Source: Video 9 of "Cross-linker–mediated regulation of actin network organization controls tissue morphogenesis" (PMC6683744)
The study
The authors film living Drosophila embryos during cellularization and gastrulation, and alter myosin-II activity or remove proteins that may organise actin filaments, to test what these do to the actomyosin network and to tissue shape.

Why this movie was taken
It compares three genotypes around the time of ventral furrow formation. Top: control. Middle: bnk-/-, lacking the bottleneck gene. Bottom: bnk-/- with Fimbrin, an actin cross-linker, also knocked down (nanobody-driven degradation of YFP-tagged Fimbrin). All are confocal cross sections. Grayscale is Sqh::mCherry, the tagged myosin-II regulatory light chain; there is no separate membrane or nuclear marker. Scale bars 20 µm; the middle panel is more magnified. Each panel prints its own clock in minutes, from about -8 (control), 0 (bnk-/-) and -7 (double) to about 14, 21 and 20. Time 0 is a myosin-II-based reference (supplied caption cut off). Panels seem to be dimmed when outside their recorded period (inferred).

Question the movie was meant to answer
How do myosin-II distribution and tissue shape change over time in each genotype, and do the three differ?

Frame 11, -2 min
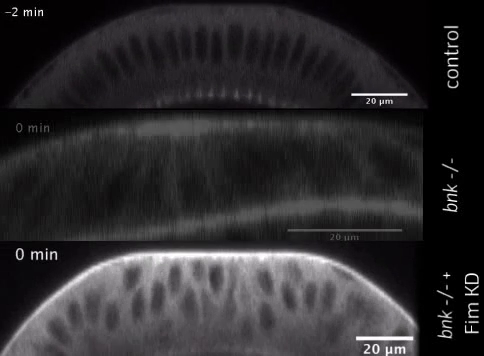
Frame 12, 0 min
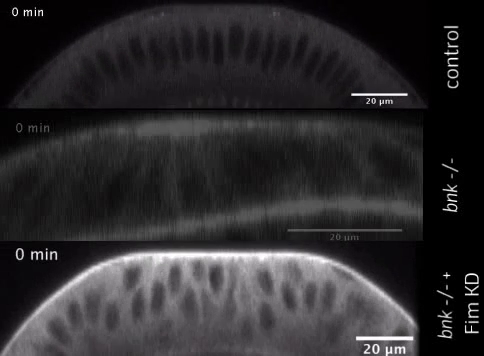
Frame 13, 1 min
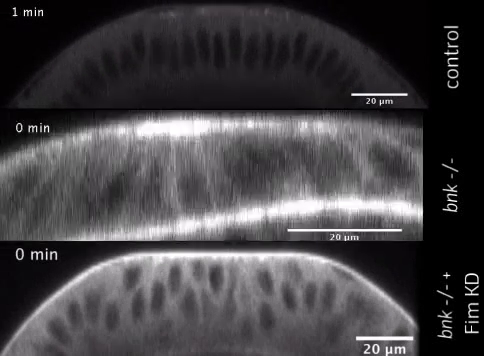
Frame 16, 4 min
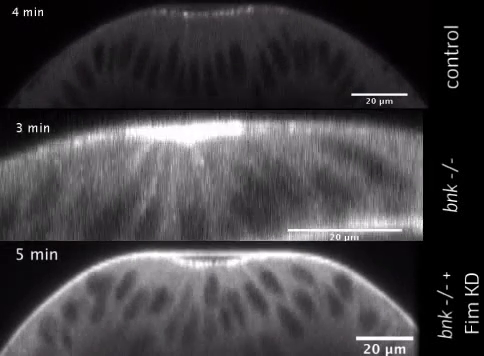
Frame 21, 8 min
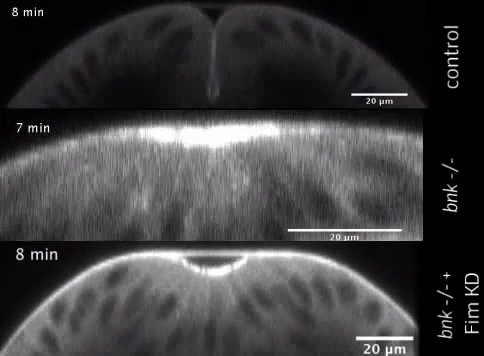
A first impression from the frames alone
Strong basal myosin coexists with apical myosin, and leaves view under the mesoderm before the flank. Seen: at 0 min a nearly continuous basal band coexists with the apical patch; it passes below the field under the patch by 1-2 min but persists on the flank, fading by about 7 min. In the other two embryos basal myosin is nearly gone when apical clusters appear. Inference: without Bottleneck the normal order, basal loss then apical gain, is overlapped. The basal front may still be patterned by mesodermal fate, or it may simply be deeper there. Folding does not start after the flank band fades, so visible basal tension alone may not explain the block.

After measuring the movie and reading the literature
Apical myosin appears while bnk cells are short
In the one filmed embryo lacking Bottleneck, ventral cells already have strong surface myosin while the inward-growing cell furrows are only about 15-21 µm deep and still bright with myosin, probably because slow cell formation overlaps with gastrulation.

This rests on one bnk embryo, with no frames before its clock 0 and no clock shared with the control, so cause is untested.

Before a fly embryo folds, furrows grow inward to make cells, led by a basal myosin network. Ventral cells then gather myosin at their outer surface and fold. The reader saw both pools strong together in the bnk mutant, and the basal one vanishing under the mesoderm first.

The coexistence is confirmed in that embryo. At clock 0 the apical patch and the band beneath it are 2.56 and 2.36 times cytoplasm, near saturation. In the control the basal ratio has dropped from 2.58 to 0.73 by apical onset; in the double mutant it is 0.76.

The vanishing under the patch is not seen to be loss. The band is still bright as it reaches the panel edge within 1-2 min. It lies 5-6 µm deeper there than on the flank, so it exits first. The reader's own caution was right. A link to mesodermal fate cannot be tested: the left flank is cropped and the section may be oblique.

Depth suggests the likeliest cause. The bnk front is about 20 µm deep at clock 0; control and double are about 33-35 µm. The paper reports bnk furrows ingressing about 1.5 times more slowly (Fig. 6K), and Fig. 8 draws short bnk cells at gastrulation. At 17-20 µm the control is equally bright, so the bnk band at 0-2 min looks like a late front, not extra myosin.

One measurement counts against a simple depth rule. The flank band loses about half its excess between 1 and 4 min, still in view at 16-19 µm, where control is bright. Basal loss may therefore follow stage as well as depth, or differ in bnk. I lowered my confidence for this.

The strict 'normal order' is overstated. Two-photon imaging in wild type shows basal rings at gastrulation onset, lost progressively and faster in mesoderm.

On the block to folding, the flank's fade says little about tension under the patch, which is unseen after 2 min. The authors propose increased basal contractility. Anillin knockdown embryos fold without basal membranes, so incomplete closure alone may not suffice.

Fig. 7K prints this frame, but no passage found joins it to the slow furrow. Left as new is only the depth at strong apical myosin and the flank dimming, n=1. The deciding test is deep two-photon imaging of several bnk embryos from before apical onset, recording front depth and both myosin pools per cell.

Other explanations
1. Mesoderm loses basal myosin before flank in this embryo (reader's patterned front): about 10% that this movie shows it. For: wild-type mesoderm loses it faster (Krueger 2018). Against: the band is bright until cropped under the patch, and the only measured in-view dimming is on the flank. Loss under the patch is unseen, not excluded.
2. Front is simply deeper under the patch, so it exits first: about 85% as the reason for the order. For: 5-6 µm depth difference over about 40 µm and continued sinking. Whether the gradient comes from fate, flow from apical constriction, section angle or uneven bnk cellularization cannot be told: the left flank is cropped, and the fitted apical radius (205 µm against 96 µm in control) warns of a flattened or oblique view.
3. Hypercontractility keeps basal myosin beyond its stage: about 20% as an added cause. For: premature basal constriction (Figs. 6J, 7D-F). Against: no excess at matched depth, and flank dimming at 1-4 min.
4. Display and optics: minor but real. Panel is saturated; one-photon signal dims with depth and so exaggerates control loss. Cytoplasm in the bnk panel rises 87 to 122 grey over the first 5 min, which lowers ratios and argues against bleaching.

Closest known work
PMC6276876 (Krueger 2018; opened, passages): nearest. Wild type, two-photon: basal rings are present at gastrulation onset, apical myosin accumulates while basal is lost 5-fold in mesoderm and about 3-fold in ectoderm, faster in mesoderm (N=3); retained basal myosin blocks folding. Same: the two pools overlap in time. Differs: no bnk mutant.
PMC6683744 (source; opened): shows the frame and the slow furrow separately, and draws short cells.
PMC4958320 (dunk; opened): names bnk as a cellularization regulator; passages found say nothing on bnk gastrulation.
PMC11586522 (anillin knockdown; opened but my terms had no match; abstract): basal membranes fail yet furrowing is essentially normal.
Left as new: only the front depth at strong apical myosin in one bnk embryo, and the early flank dimming. No paper in 7 searches reports these.

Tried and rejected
Whole-panel maximum for the band picked up the scale bar; redone with it excluded or interpolated. Recovering unsaturated values from dimmed frame 12: dimming was applied after clipping. Left-right comparison about the patch: left band cropped. Automatic control depth at 0 min failed (22-25 µm); kymograph row gives 34-35 µm. Automatic double depths at x 160 and 280 also failed at 0 min (21-24 µm), so only x 190-250 is used. Sagittal auto-tracking in V3 was unreliable; printed depths used. My first claim that basal brightness follows depth was withdrawn: flank dimming at 17-19 µm contradicts it. The strict 'basal loss then apical gain' order was dropped because wild-type two-photon data show overlap.

